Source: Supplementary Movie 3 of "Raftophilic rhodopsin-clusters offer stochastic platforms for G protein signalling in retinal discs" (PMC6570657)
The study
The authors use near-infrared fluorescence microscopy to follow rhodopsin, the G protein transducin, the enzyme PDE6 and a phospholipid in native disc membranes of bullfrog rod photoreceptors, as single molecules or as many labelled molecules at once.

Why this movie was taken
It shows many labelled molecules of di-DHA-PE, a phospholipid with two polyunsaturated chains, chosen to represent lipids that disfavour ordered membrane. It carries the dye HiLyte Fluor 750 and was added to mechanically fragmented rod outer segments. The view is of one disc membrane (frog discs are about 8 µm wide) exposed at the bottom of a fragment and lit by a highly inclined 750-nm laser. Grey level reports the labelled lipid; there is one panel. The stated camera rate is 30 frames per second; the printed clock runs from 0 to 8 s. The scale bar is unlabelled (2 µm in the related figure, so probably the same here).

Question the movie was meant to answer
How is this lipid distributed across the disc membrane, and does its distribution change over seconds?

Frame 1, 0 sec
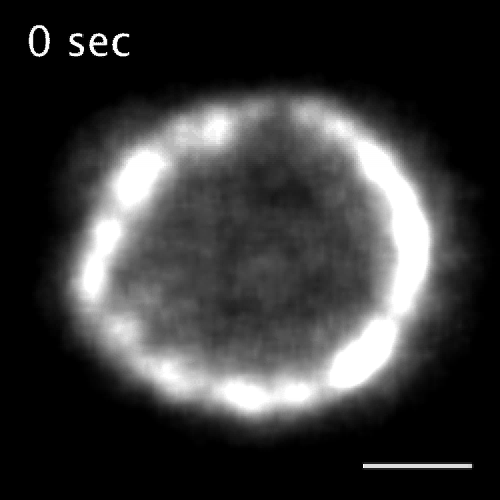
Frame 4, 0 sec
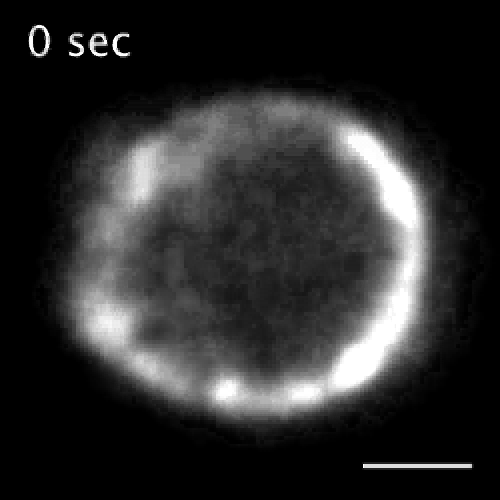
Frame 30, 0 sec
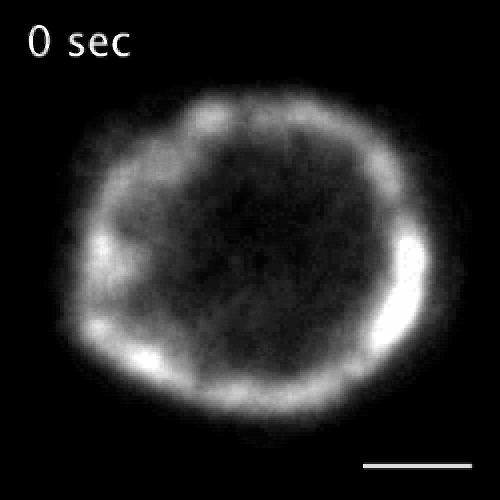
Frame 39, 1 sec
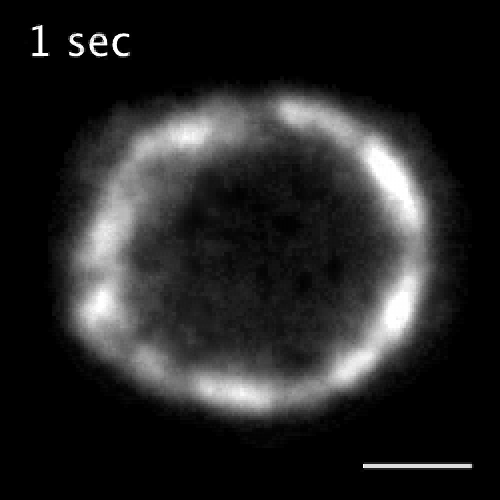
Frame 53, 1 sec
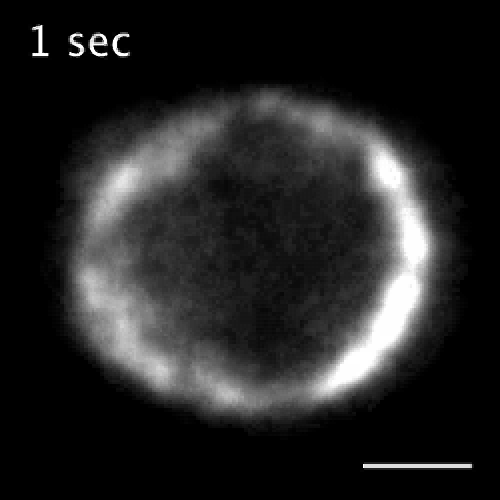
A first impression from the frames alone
The polyunsaturated lipid keeps a marginal ring for the whole movie, although its local pattern turns over in tenths of a second. Frames: the margin is richer than the face in every sampled frame, while individual patches form and vanish between samples. Contrast between rim and face grows as the face darkens. Inference: diffusion fast enough to erase patches should also mix rim and face if they form one continuous fluid bilayer. The lasting ring therefore needs a continuing cause: preference for the curved rim, exclusion from an ordered or rhodopsin-rich centre, a barrier between rim and lamella, or a separate membrane (plasma membrane or deeper disc edges). The ring itself is probably close to what the authors wanted to show. The less explained part is fast mixing along the ring beside weak equilibration across it.

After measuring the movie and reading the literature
Labelled lipid keeps a flickering ring at disc edge
In the two movies of a labelled polyunsaturated lipid on broken frog rods, the lipid stays as a bright ring at the disc edge while its patches reshuffle within about a tenth of a second, as the authors already report; which membrane forms the ring was never tested.

The deciding tests cannot be run on these files: there is no marker for disc rim or plasma membrane, no bleaching, and no second lipid with the same dye. What follows separates what is seen from what is guessed.

Seen. A labelled phospholipid with two DHA chains rings the edge of the disc. Rim exceeds face in 299 of 299 unique frames. The ring recurs in the one other movie of this lipid and is absent from 2 of 2 dense rhodopsin and transducin movies, so it is not an illumination effect. In the main movie, patches on the ring lose over half their correlation in 0.06 s and most by 0.15 s, far beyond shuffled frames, over a fixed uneven brightness.

Not upheld. The growing rim-to-face contrast depends on a background clipped to zero. Values read by eye from Fig. 6c suggest 63-72 grey levels are missing; restoring 50 or more removes the trend and puts the contrast near three.

Inference. A lasting difference does need a lasting cause, as the first reader says. It does not show weak exchange: a simulated continuous disc with a merely favoured edge keeps its ring while its patches turn over. The measured decay is faster than every simulation, so I fit none. Looking for patches spreading inward cannot decide, since the barrier-free simulation shows no delayed spread either.

Which membrane? The lipid came from the medium, and the authors draw the plasma membrane right beside the disc edges. Frog discs are cut by deep incisures, lined by rim, so a lipid drawn to disc rims should also mark radial lines. None appear, and artificial lines with a tenth of the ring's density would have stood out, about 2-fold or more at every depth tested. That leans towards a plasma-membrane wall, if the incisures survived breakage and stayed still, which I could not check. On the other side, the authors report molecules crossing to the centre and returning. My tracks in their single-molecule movie rarely show whole return trips (0 of 38 at the middle threshold), but the tracker also missed most trips I planted, so this says nothing firm. I put plasma membrane at about 50% and disc edge at 40%.

The paper already reports the finding: a 'vigorously fluctuating annular distribution', plotted in Fig. 6b-c, with returning molecules in Fig. 6d, and Supplementary Fig. 5 shows that the probe avoids ordered membrane. DHA lipids at curved disc edges were proposed before. What remains is a missing control.

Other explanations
1. Disc-edge sorting (authors), about 40%. For: Fig. 6d and text, molecules return to the rim; dye-lipid avoids the ordered squares in an artificial bilayer. Against: no radial spokes, only if incisures survived; artificial-bilayer exclusion is visibly incomplete (unmeasured).
2. Barrier between rim and lamella, about 5%. For: rim fluctuations do not visibly spread inward (zero-lag correlation 0.57 at 0.44 um, 0.17 at 0.9 um, 0.02 at 1.65 um). Against: a barrier-free simulation also shows no delayed inward peak, so the test has no power.
3. Illumination or microscope edge effect, under 2%: absent in 2 of 2 rhodopsin/transducin movies.
4. Contrast growth as real loss from the face, about 10%: vanishes when about 50 or more clipped levels are restored.

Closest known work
PMC6570657 (opened, source): nearest; same ring, fluctuation and return to rim. Left as new: only the patch timing, the clipped-contrast correction and the absent spokes, from one disc.
PMC5519357 (opened at passages): proposes that flexible DHA phospholipids suit curved disc edges; no live lipid ring.
PMC4619631 (opened at passages): AFM of frog and mouse discs, rim distinct from lamella, frog discs lobed by deep, fragile incisures; no lipid probe.
PMC7006936, PMC5607320 (search openings only): rhodopsin raft simulation; plasma membrane more hydrophobic than disc. No ring seen in those openings.

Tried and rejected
Contrast growth as biology: rejected, depends on clipping.
Rim-to-face lag correlation: no power.
Model ranking by decay: not done; measured decay is faster than all simulations, the wall simulation has no haze, simulations have no camera noise.
Tracking Movie 4 for rim-centre-rim trips: inconclusive. At threshold 30, 38 tracks reached the centre, 0 started and ended at the rim and 32 did neither (5 and 145 of 189 at threshold 12). This is against the 'always returned' reading, but in injected trips the tracker followed only 1, 9 and 13 of 40, so it cannot contradict the authors.
Spokes: none; positive control passes except that with 20 spokes at 10% density the injected signal is only about 2-3 times the measured.

